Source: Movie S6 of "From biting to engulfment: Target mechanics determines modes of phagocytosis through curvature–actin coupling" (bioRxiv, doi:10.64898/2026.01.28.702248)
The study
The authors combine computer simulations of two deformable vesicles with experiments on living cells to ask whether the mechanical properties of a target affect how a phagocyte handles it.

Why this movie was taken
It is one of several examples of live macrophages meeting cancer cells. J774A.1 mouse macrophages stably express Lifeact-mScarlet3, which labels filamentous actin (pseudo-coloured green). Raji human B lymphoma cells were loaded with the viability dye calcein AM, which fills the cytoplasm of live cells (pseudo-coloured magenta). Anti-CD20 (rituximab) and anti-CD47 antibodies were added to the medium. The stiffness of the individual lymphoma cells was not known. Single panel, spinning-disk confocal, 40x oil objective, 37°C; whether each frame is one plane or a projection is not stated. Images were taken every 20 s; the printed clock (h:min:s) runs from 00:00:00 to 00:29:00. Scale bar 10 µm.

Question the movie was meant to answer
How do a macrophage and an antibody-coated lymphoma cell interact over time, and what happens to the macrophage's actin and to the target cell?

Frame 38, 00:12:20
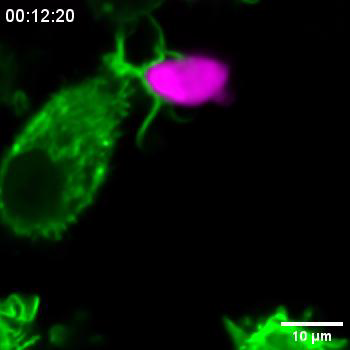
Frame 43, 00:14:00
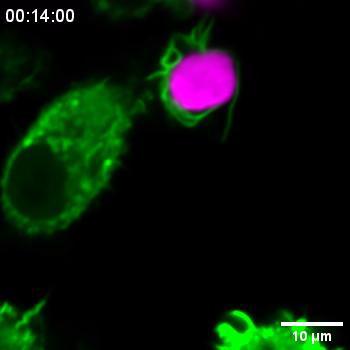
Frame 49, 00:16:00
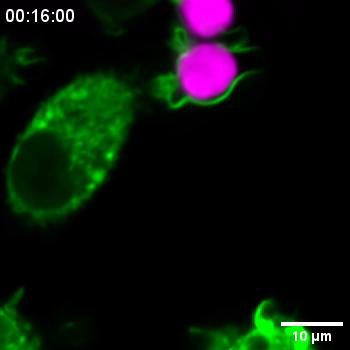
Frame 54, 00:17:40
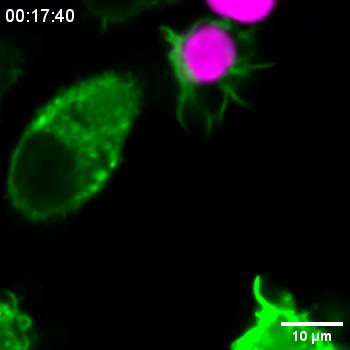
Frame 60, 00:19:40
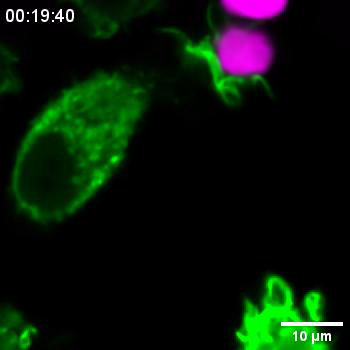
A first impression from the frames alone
A phagocytic cup stays fully active at the end of a long, almost invisible neck. From 00:12:20 the broad grip thins to a stalk, and by the end about 17 µm of mostly dim Lifeact separates the macrophage body from the cup. The cup still builds and dismantles sheets, loops and spikes every 20 s, while the body beside the neck stays quiet. Cups are usually described as part of, or close to, the cell body. A remote cup would need local actin, membrane and receptor signalling, or transport along the neck. The neck may be thicker than it looks because much of it is probably out of focus. A cup torn off as a self-sustaining actin-rich fragment, or one fed by another macrophage, is less likely but not excluded.

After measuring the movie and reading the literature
Active grip at the end of an arm
In one cell, a macrophage holds a cancer cell at the end of a faint, probably broad and partly out-of-focus arm, and the actin grip keeps rearranging, though less as the arm lengthens; the authors' model already shows a long pushing arm, and microglia are known to form cups on long branches.

What cannot be settled comes first. The claim of a remote but continuous cup needs a z-stack, a membrane dye or bleaching. None exists for this file, and the Methods passages state no plane or projection. It is one macrophage and one target.

What is seen: the cup lies about half a micrometre from the body until frame 41, then 1.4-7.6 µm away to frame 59, and 7-13.5 µm away in 29 of 29 frames from 60 to 88, about nine minutes. The target travels about 27 µm to the right while the body centroid stays within a few micrometres. The body's near edge did fall back about 5 µm at frames 40-42, so the gap is partly neck fading or retraction.

The grip keeps rearranging. It changes more than the nearby body tip in 44 of 44 frame pairs after frame 44, and its actin area does not shrink. But 'fully active' is too strong: remodelling falls from 0.33-0.34 to 0.23 and declines with distance (Spearman -0.52). Another measure shows no clear trend.

The neck also needs correcting. The quoted 17 µm is the distance to the target. The cup is about 12 µm away at the last frame, or 3 µm if faint actin counts. Contrast stretching shows a dim band 4-9 µm wide with puncta and filaments that brightens from frame 80. A faint path joins cup and body in 29 of 29 late frames; to the upper cell, and in a mirrored null, 0 of 29. Before that, 10 of 18 frames had some path to the upper cell, and a control ring around the cup was inconclusive. A broad arm partly out of focus is the best account; a thin tether, a fragment or a second macrophage remain possible.

None of three other experimental movies opened shows such a neck. The simulated pusher makes a long arm, then lets go.

The paper prints this cell as 'pushing' (Fig. 7E) beside a necked simulation (Fig. 7H), and discusses the model's 'finger' and 'long protrusion'. It does not, in passages read, discuss the actin-poor neck or continued remodelling. Microglia are already known to form phagosomes at the tips of roughly 20 µm branches. What remains is modest: one antibody-driven example that had not let go when the movie ended, with cause and supply untested.

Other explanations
1. Thin tether with a largely self-sufficient cup: about 9%. For: very dim at frames 64-78; defocus could broaden a thin tether; falling cup remodelling with gap would fit limited supply. Against: FWHM 4-9 µm and later brightening.
2. Torn-off autonomous fragment: about 5%. For: brightness minimum at frames 64-76; falling remodelling; the body edge fell back about 5 µm at frames 40-42 and the tip went quiet afterwards. Against: faint path in 29 of 29 late frames and a brighter link later.
3. Cup owned or fed by another macrophage: about 6%. For: a path >=5/255 to the upper cell exists in 10 of 18 frames 42-59 and 3 of 8 frames 34-41; it was stronger than or equal to the body path in 1 of 18. Against: 0 of 29 frames from frame 60. A neighbour above or below the plane is not excluded.
4. Glare between two bright objects: not excluded as a contributor. Against it as the sole cause: glare on other body sides is 0.1-1.4, and the neck contains structure. For: cup-side ring was not directional in 3 of 10 frames.

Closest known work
Nearest: PMC9674339 (opened at passages). Zebrafish microglia form phagosomes at tips of long branches, average 20 µm, measured from cell-body centre to phagosome; about 40% of cups abort. Same: a macrophage-lineage cup far from the soma. Different: in vivo, apoptotic neurons, membrane marker, phagosome carried to the soma. Left as new: an antibody-coated live lymphoma cell held by a cultured macrophage on an actin-poor arm, n = 1.
Source preprint simulations, Figs 4D, 6E, 7H, Movie S9: same arm geometry; the model detaches in 4D/S9, the cell holds to the end of the movie.
PMC3029235 (opened): neutrophils push zymosan about 1 µm but antibody-coated targets 0.12 µm. Same: protrusive push. Different: cell type and scale.
PMC13117700 (opened): long membrane extension on IgG microneedles, coupled to migration; follows a rigid needle.
PMC12716991 (opened at the one matching passage): target tension sets trogocytosis versus phagocytosis; no arm in that passage.
PMC4552846 (abstract opening only): cut anucleate fragments, including of leukocytes, bleb, so fragments can stay mobile.

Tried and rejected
First segmentation failed, replaced in a check. Body masks at frames 52 and 82 are truncated (about 205 against 330 µm²). The cup-ring control was inconclusive and is not counted as support. My first draft said cup activity was undiminished and lasted 10-15 min: a second measure shows a decline, and the long-gap period is about 9 min. It also said the body does not back away; its near edge fell back about 5 µm at frames 40-42. Reading target area loss as biting was dropped, since area recovers. The body box in a check contains static texture, so the body comparison now uses the tip. Searches found no paper on a macrophage holding a lymphoma cell on a long arm, but cover titles and abstracts only.

